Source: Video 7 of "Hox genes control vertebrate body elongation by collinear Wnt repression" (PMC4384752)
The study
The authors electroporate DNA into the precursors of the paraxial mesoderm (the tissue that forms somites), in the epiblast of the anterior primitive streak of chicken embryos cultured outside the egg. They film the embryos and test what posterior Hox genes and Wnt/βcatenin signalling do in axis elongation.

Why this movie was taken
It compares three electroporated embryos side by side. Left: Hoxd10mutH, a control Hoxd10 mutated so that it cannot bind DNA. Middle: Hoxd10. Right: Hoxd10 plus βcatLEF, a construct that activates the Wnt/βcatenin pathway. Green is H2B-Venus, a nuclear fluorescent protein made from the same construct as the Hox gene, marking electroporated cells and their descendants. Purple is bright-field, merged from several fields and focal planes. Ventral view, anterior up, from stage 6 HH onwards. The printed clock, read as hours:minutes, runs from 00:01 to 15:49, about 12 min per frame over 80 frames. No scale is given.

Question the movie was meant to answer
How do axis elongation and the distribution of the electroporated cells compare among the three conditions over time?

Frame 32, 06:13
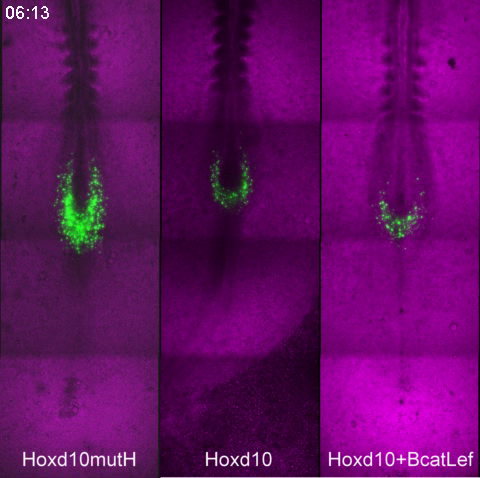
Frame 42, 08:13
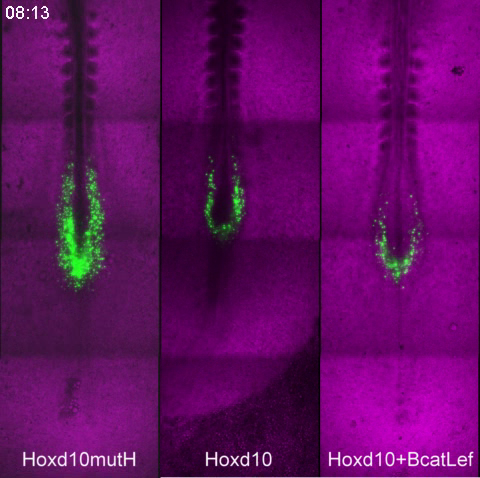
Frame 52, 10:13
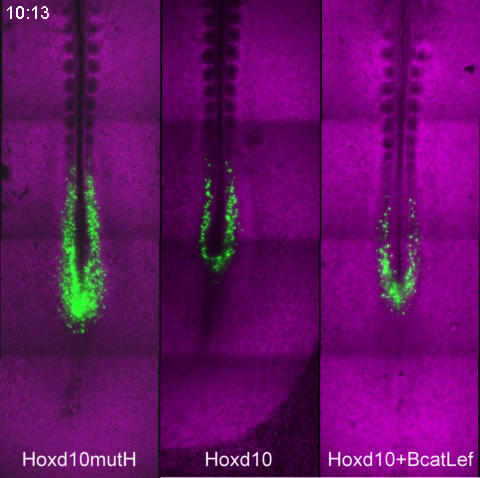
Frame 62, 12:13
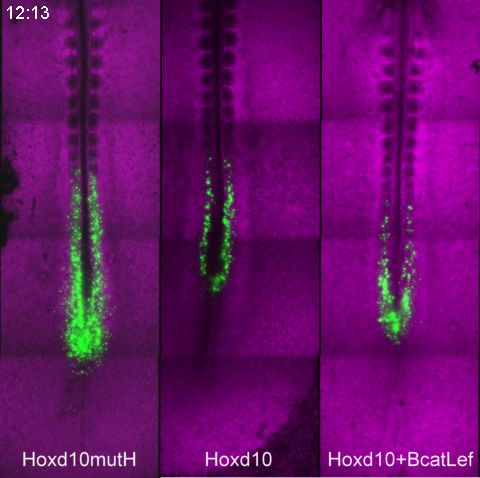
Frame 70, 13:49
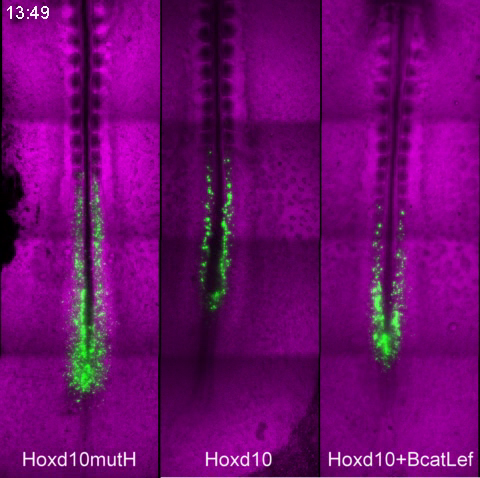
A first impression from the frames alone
The streak just behind the labelled precursors travels tailward with them and does not shorten. Seen: a small dark midline spot behind the labelled group moves tailward frame after frame. Its distance from the rear edge of the H2B-Venus population stays almost the same for about eight hours. Established: node regression is usually described together with streak shortening. Inference: in this embryo the labelled pool does not advance through this stretch of streak. Pool and streak are carried back together, so lengthening must come from tissue ahead of, or at, the pool. The notes saw posterior tissue moving but did not identify this constant-length segment.

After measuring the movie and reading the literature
Streak travels tailward with the labelled cells
In one chick embryo a natural dark speck on the midline behind the fluorescent body-forming cells moved tailward with them for about 15 hours without the distance closing, but all four other embryos with a trackable midline mark showed some shortening, so this is mainly a clean example of the long-known tailward transport of the primitive streak.

What could not be tested comes first: the speck's germ layer, the source of force, and replication within a condition (one embryo each). The replication that was possible, in other embryos, came out against strict constancy: 0 of 4 with a trackable midline landmark kept their gap, although all 4 landmarks moved tailward.

As the chick body lengthens, the node and the progenitors behind it move tailward. The question is whether these progenitors advance through the streak behind them or whether the two travel together.

In the Hoxd10+bcatLEF embryo the reader's observation holds. A dark midline speck moves about 126 px between frames 30 and 70, while its distance to the label's rear stays at 72-76 px; it is 70-73 px in frames 1-22. The label's inner notch agrees through frame 70. Some edge definitions do shrink by about 10 px or more, probably because the label brightens and spreads.

The needed test was whether the streak itself, and not only the speck, moves at this speed. With the speck painted out, midline texture at most positions behind the label moves within a few tenths of a pixel per frame of the label's rear from frame 25 to 61; a few positions read low, and later frames are too poor to test. Tissue ahead is slower, and tissue to the sides lags. So in this embryo the pool does not advance through this stretch, and length is gained ahead of or at the pool. That is kinematics only; no force or gene effect is shown.

The title's "does not shorten" applies only to this short stretch. The stretch behind the speck shortens from 99 to about 90 px, and node-to-speck distance probably falls from about 125 to 111 px early on, by a noisy measure. Elsewhere gaps fall 61 to 45 px in Hoxc11, 88 to 68 in Hoxa13+bcatLEF, 83 to 75 in Hoxa13mutH and 117 to 108 in Hoxc11+bcatLEF. The mutH control of this movie has broadly similar tracers, so nothing suggests a rescue-specific effect.

The paper measures somite-to-node distance and plots elongation rate in Figure 8F; I found no streak length. A review I opened credits Spratt's 1947 carbon marking with showing that regression is largely real caudal movement with a shortening streak and anterior drive. What is left as new is one constant distance in one embryo: sound, but modest.

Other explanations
(1) Debris or an endodermal speck sliding independently: about 0.08. For: ventral view, collapsed focal planes. Against: it lies on the visible streak line and masked streak texture moves at its speed. But endoderm moving together with the streak would look the same, so the layer stays open. (2) Real shortening hidden by the choice of label edge: about 0.15. For: low-threshold and maximum-row edges approach the spot. Against: inner notch and masked texture agree with constancy. (3) Mixed strain, with local extension near the pool and compression farther back or between node and pool: about 0.4 as a contributor, overlapping the main explanation. (4) bcatLEF-specific effect: about 0.05; both other bcatLEF embryos with landmarks shorten and control tracers are similar. (5) Registration or stage jumps: excluded for the gap.

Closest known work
Nearest opened: PMC13192143 (passages), a review of the chick organizer. It says carbon marking (Spratt 1947; Spratt and Condon 1947) showed node regression to be largely real caudal migration of cells, with some streak cells incorporated into the shortening tail bud, and that Spratt placed the driving forces in more anterior blastoderm. Same: material caudal movement, with the source ahead. Left as new: only a measured constant gap between the labelled paraxial progenitors and one streak mark, in one embryo. Spratt 1947 was not read and may contain marks equivalent to this one. PMC11466625 (opened, passages): elongation-dominated movement of the posterior chick axis and PSM density; no streak segment. PMC8812687 (listing only): resident node cells. PMC11087055 (listing only): earlier gastrula flows.

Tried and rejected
First automatic track of the second dot was captured by stationary dirt; replaced by a background-subtracted one. Fixed-threshold label edges were treated as secondary because they move with brightness, although they go against constancy. Virtual tracers in weakly textured panels or across fixed stitch lines are unreliable; they suggest shortening in Hoxd10 (60 to 32 px), Hoxc11mutH (60 to 20), Hoxc11 (60 to 43), Hoxc11+bcatLEF (60 to 36, but 90 to 77) and Hoxa13mutH (60 to 49), which goes against a general constant-length segment. The script stopped before the last Video 6 panels. Hoxa13+T, Hoxc11mutH, Hoxd10 and Hoxd10mutH gave no discrete landmark. The Hoxa13+bcatLEF mark is large and up to 10 px off the midline, and may be debris. Tests that cannot be run here: dye or carbon marks in epiblast and endoderm, replicate embryos, cutting the posterior streak.

